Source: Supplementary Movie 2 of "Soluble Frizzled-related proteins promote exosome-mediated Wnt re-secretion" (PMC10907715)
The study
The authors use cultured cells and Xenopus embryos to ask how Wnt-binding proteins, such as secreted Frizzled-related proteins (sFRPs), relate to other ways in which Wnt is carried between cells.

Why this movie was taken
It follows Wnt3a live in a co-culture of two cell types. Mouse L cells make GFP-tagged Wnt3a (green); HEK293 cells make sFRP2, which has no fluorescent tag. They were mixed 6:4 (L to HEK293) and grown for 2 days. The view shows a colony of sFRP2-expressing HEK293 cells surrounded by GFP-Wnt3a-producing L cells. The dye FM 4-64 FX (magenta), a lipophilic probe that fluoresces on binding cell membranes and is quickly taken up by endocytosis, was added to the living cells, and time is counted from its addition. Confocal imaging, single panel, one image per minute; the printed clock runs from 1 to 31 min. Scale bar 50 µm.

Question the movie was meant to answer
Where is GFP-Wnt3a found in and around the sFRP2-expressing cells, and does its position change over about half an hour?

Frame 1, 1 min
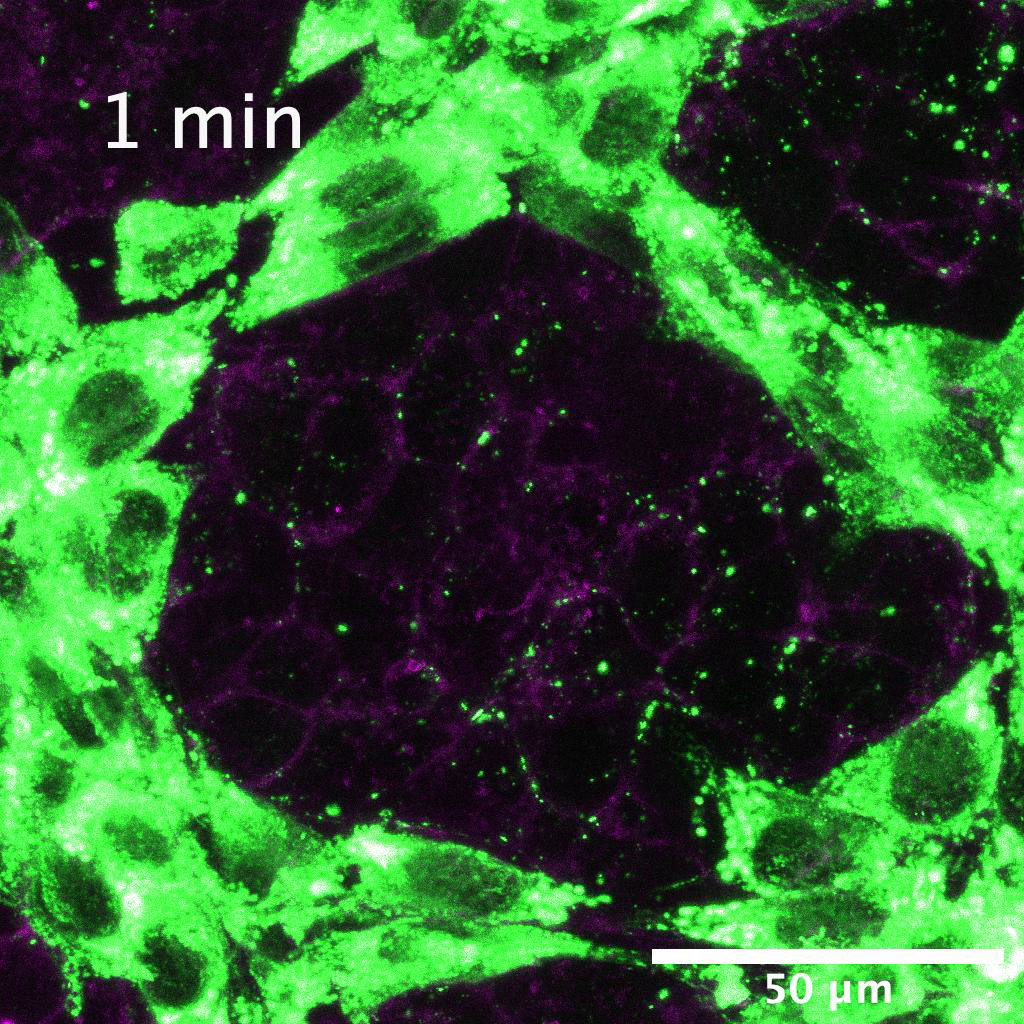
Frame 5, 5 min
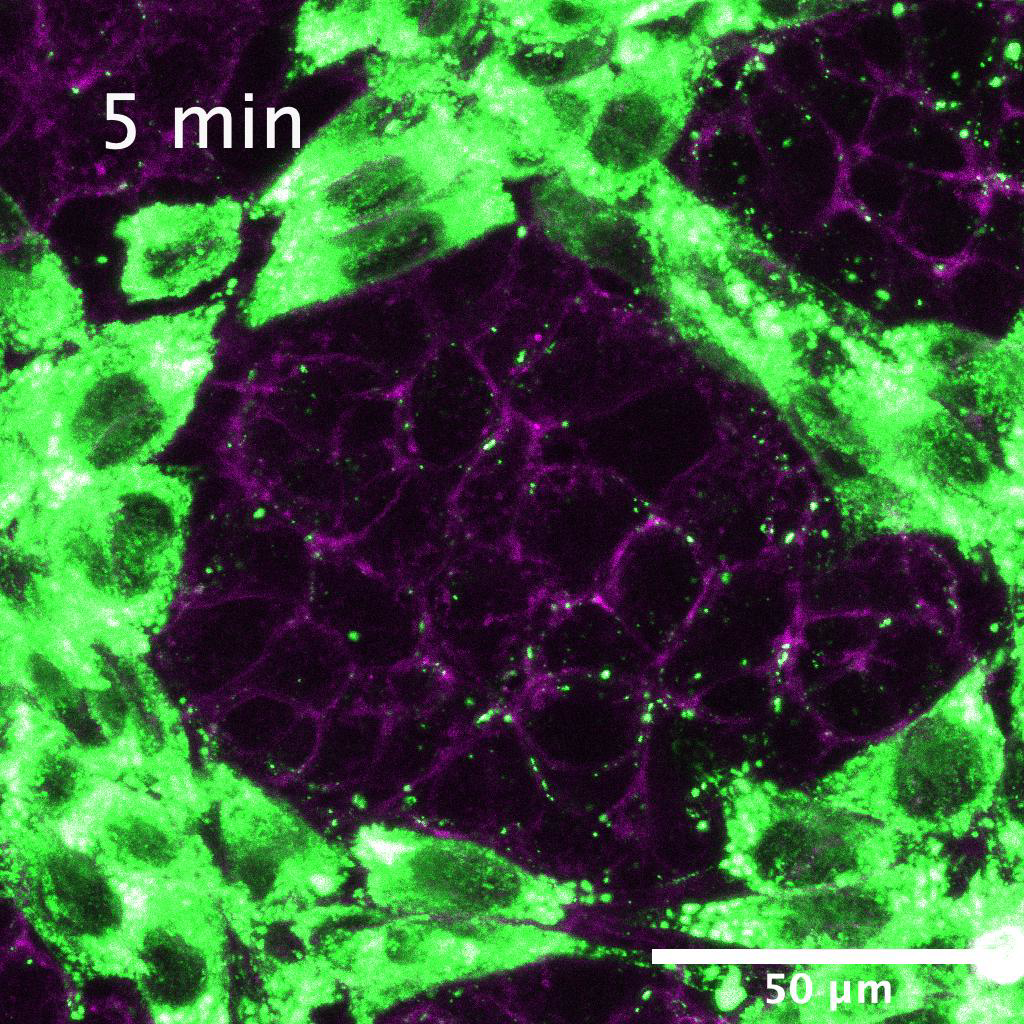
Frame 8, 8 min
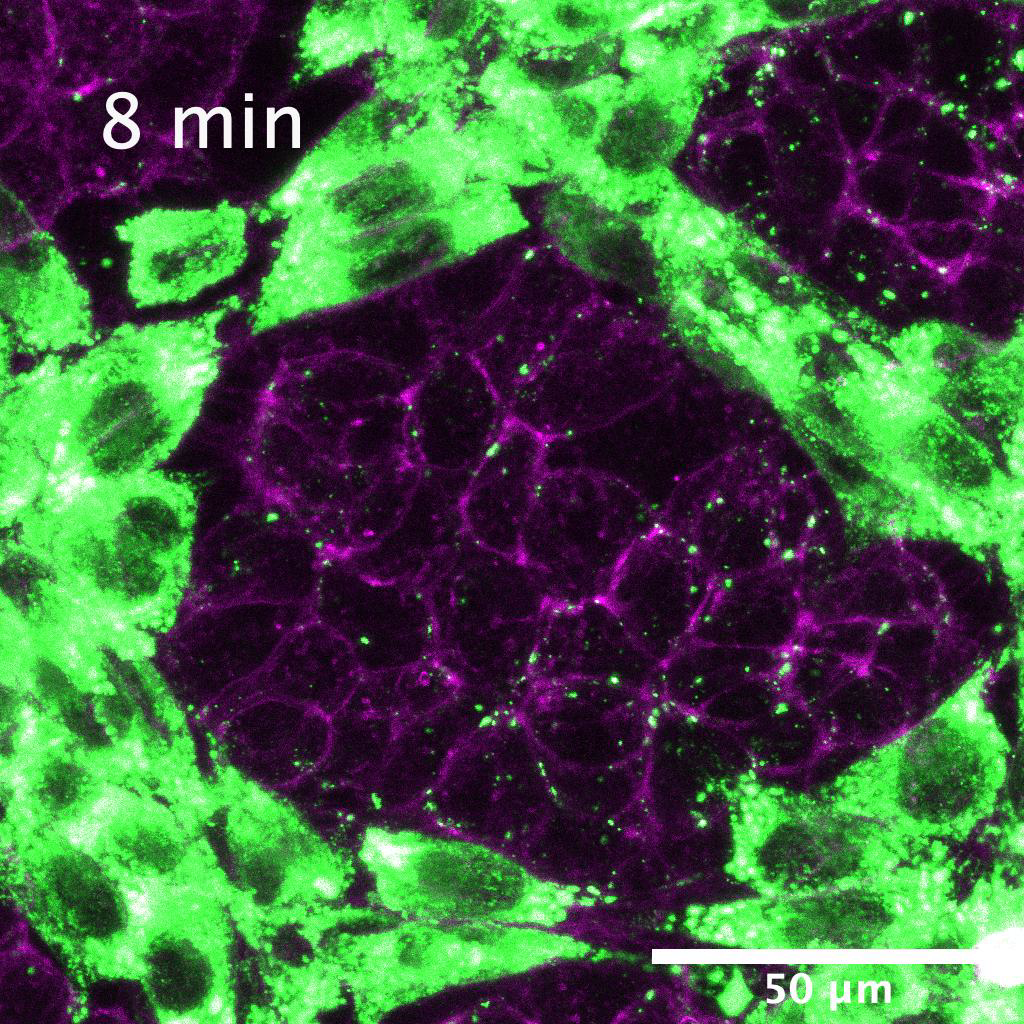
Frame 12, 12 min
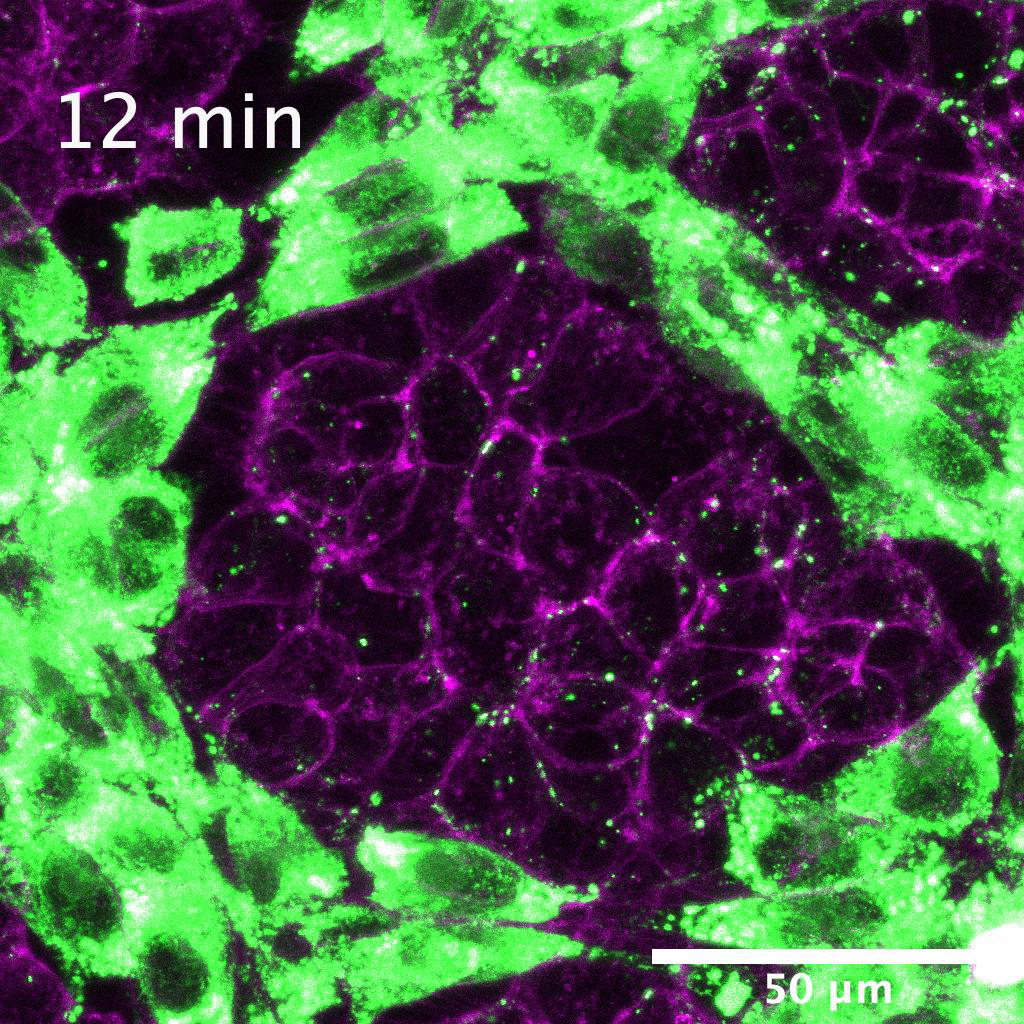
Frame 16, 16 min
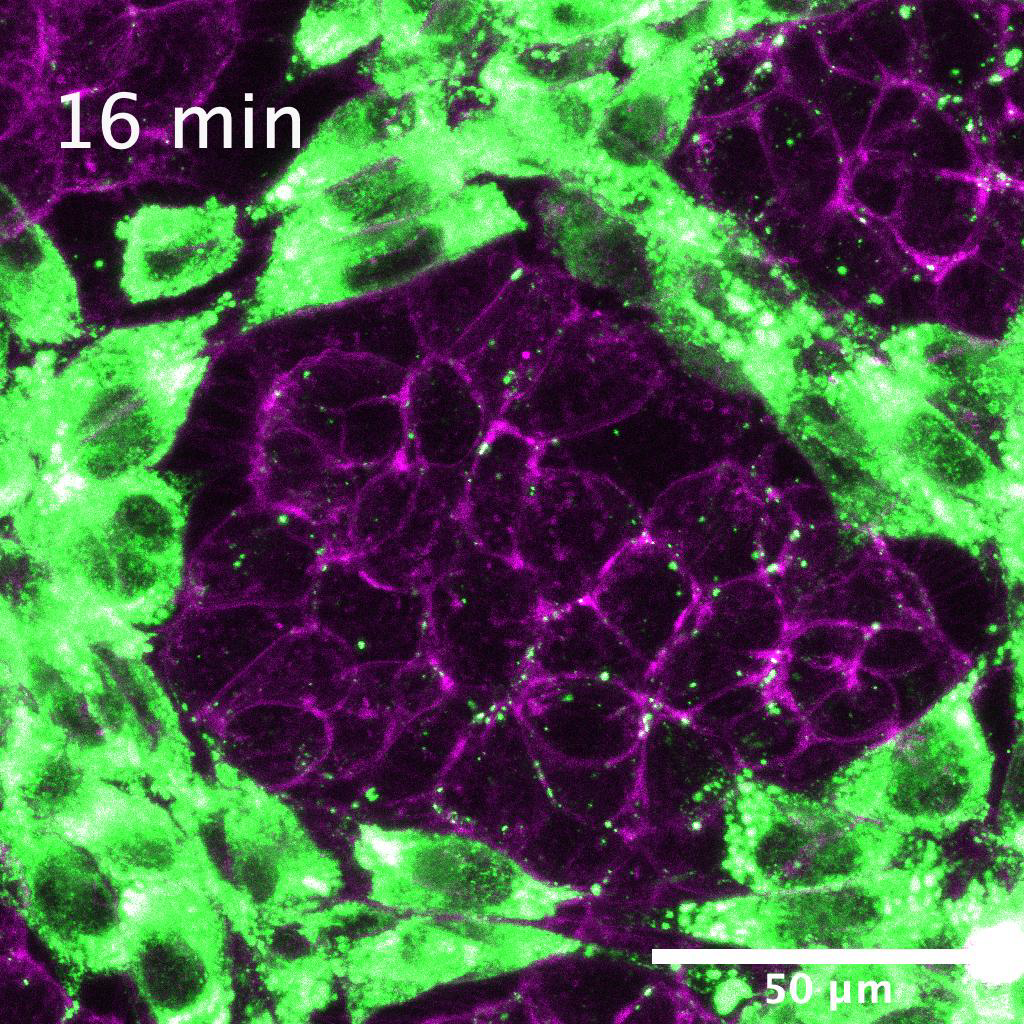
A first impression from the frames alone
Internal-looking Wnt puncta stay bright and dye-poor for half an hour, so they may not be lysosomes or ordinary endosomes. The frames show GFP puncta that stay bright and nearly still inside outlines while FM 4-64 labels borders and many internal dots. GFP fluorescence is generally quenched at lysosomal pH, so persistent brightness argues against mature acidic lysosomes, which the earlier notes offered as an explanation. As inference, the puncta could be Wnt in a neutral compartment that receives little new membrane, or Wnt on matrix or in membrane-poor aggregates above or below the cell, where a lipophilic dye has little to bind. The second reading would mean that some Wnt that looks internal in one section is extracellular.

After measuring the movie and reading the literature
Some internal-looking Wnt spots stay dye-poor
In one movie, none of 12 bright Wnt3a spots that looked internal clearly gained membrane dye in half an hour and 11 kept most of their glow, but two spots in dark gaps beside the cells behaved the same way, so whether each spot is inside a cell, and in what compartment, is untested.

What cannot be said comes first. The living cells have no z-stack, no pH test and no compartment marker, so neither the inside position nor the nature of any spot was tested.

What is seen is narrower than the first report. Cells making sFRP2 collect GFP-Wnt3a from their neighbours, and some bright spots appear inside cell outlines. My automatic rule called 27 of 73 bright tracks interior. Looking at each showed that about 15 lie on faint borders, on a filament, near L cells or are ambiguous, leaving 12. None of these 12 gained more than 20 grey levels of dye, 11 changed by no more than 20, and 11 kept at least 80% of their GFP. Three have enough dye-channel signal, relative to green, that calling them dye-poor is doubtful. All five tracks in the original 27 that gained dye lie on faint borders or strings, so I withdraw the claim that some internal spots exchange membrane. Dye-only dots in the cell interiors are real and stand about 30 levels above background, so comparable uptake would usually be seen; smaller uptake would not. Also against a special property, 27 of 46 border spots show no dye change either.

The spots are not quite still. Ten of 12 moved more like the local membrane pattern than like a fixed point, and shuffled pairings matched as well in 1.2% of trials. The effect is modest and cannot separate inside from stuck to the surface. Two bright spots in dark gaps kept 97-100% of their GFP and also gained no clear dye. Dye-poverty therefore does not prove uptake.

The likeliest reading, about even odds, is Wnt taken up before the dye arrived. The paper supplies one example: a fixed, green, dye-poor spot placed inside a cell by XZ section after 1 min of dye. Such spots need not be unusual endosomes, so the first reader's step from dye-poor to 'not ordinary endosomes' does not hold. Its caution that some internal-looking Wnt may be extracellular stands. Steady GFP disfavours strongly acidic lysosomes but was not calibrated.

One caution for users of the tag is inference only: in the paper's mCherry assay, endosome-type Wnt3a puncta outnumber exosome-type about 20 to 6 per cell, and GFP could under-report an acidic pool. What is new beyond the paper is a 30-minute persistence count for 12 spots in one movie. Live z-stacks, surface anti-GFP or acid wash, and bafilomycin would decide.

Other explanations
1. Extracellular, surface-bound or matrix Wnt, above or below cells (about 35% as main). For: 2/2 gap puncta chosen by eye behave the same: GFP 193 to 192 and 194 to 189; FM 37 to 43 and 50 to 43. The paper's fixed co-cultures used collagen-coated dishes; Supplementary Fig. 11b shows surface spots. Against: fixed matrix fits poorly with motion; surface-bound Wnt does not. Caveat: both gaps adjoin L cells and are judged cell-free only from darkness.
2. Special neutral, slowly exchanging store (about 8%). For: steady GFP. Against: nothing requires it.
3. Mature acidic lysosomes (about 5%). Against: steady GFP in 11/12; not tested.
4. Endosomes formed after dye addition (about 2%). Against: all 12 tracks exist from the early frames or persist without dye gain; 3/12 with higher dye remain possible.
5. Display artefact. Green carry-over is real but hides dye-poverty rather than making it. Duplicates and bulk bleaching are excluded; focus changes add scatter.
SIDE CLUE: in another assay most internal mCherry-Wnt3a is in non-pHluorin CD63 structures: about 20 per cell against about 6 exosome-type (Supplementary Fig. 9), and 17 of 86 red puncta were pHluorin-positive at the start of Movie 1. GFP may under-report an acidic pool. Inference only: tag, cells and timing differ.

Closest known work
PMC10907715 (source, opened): nearest. Same cells and movie; already shows an internal dye-poor spot at 1 min. Left as new: only that 12 such spots in this one movie do not gain dye in 30 min.
PMC5719454 (opened, passages): in Xenopus, Wnt8 puncta with one kind of heparan sulfate cluster often internalised and another rarely; other Wnt, no FM.
PMC3541220 (opened, passages): Wnt3a with Rab5 in microglia after 2 h; staining, no live dye.
PMC3931630 (opened, passages): acid quenching of tags in lysosomes; not Wnt.
PMC11864615, PMC6179999, PMC3200357: search results only.
No paper on persistent FM-poor Wnt3a puncta appeared in my searches of open papers.

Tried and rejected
Automatic class of 27 'interior' spots: narrowed to 12 after viewing each. My earlier statement that 5 internal spots gained dye is withdrawn: all 5 lie on faint borders or strings. Earlier motion test on 25 spots (raw 13.9, residual 11.2 px) replaced by the 12-spot test. First bleed fit failed and was redone. Automatic cell-free search was unusable. Outside puncta as a fixed substrate reference: many sit on moving cells and the gap punctum wanders. Movie 1 colour change over time not used: channels fade and survivors are selected.

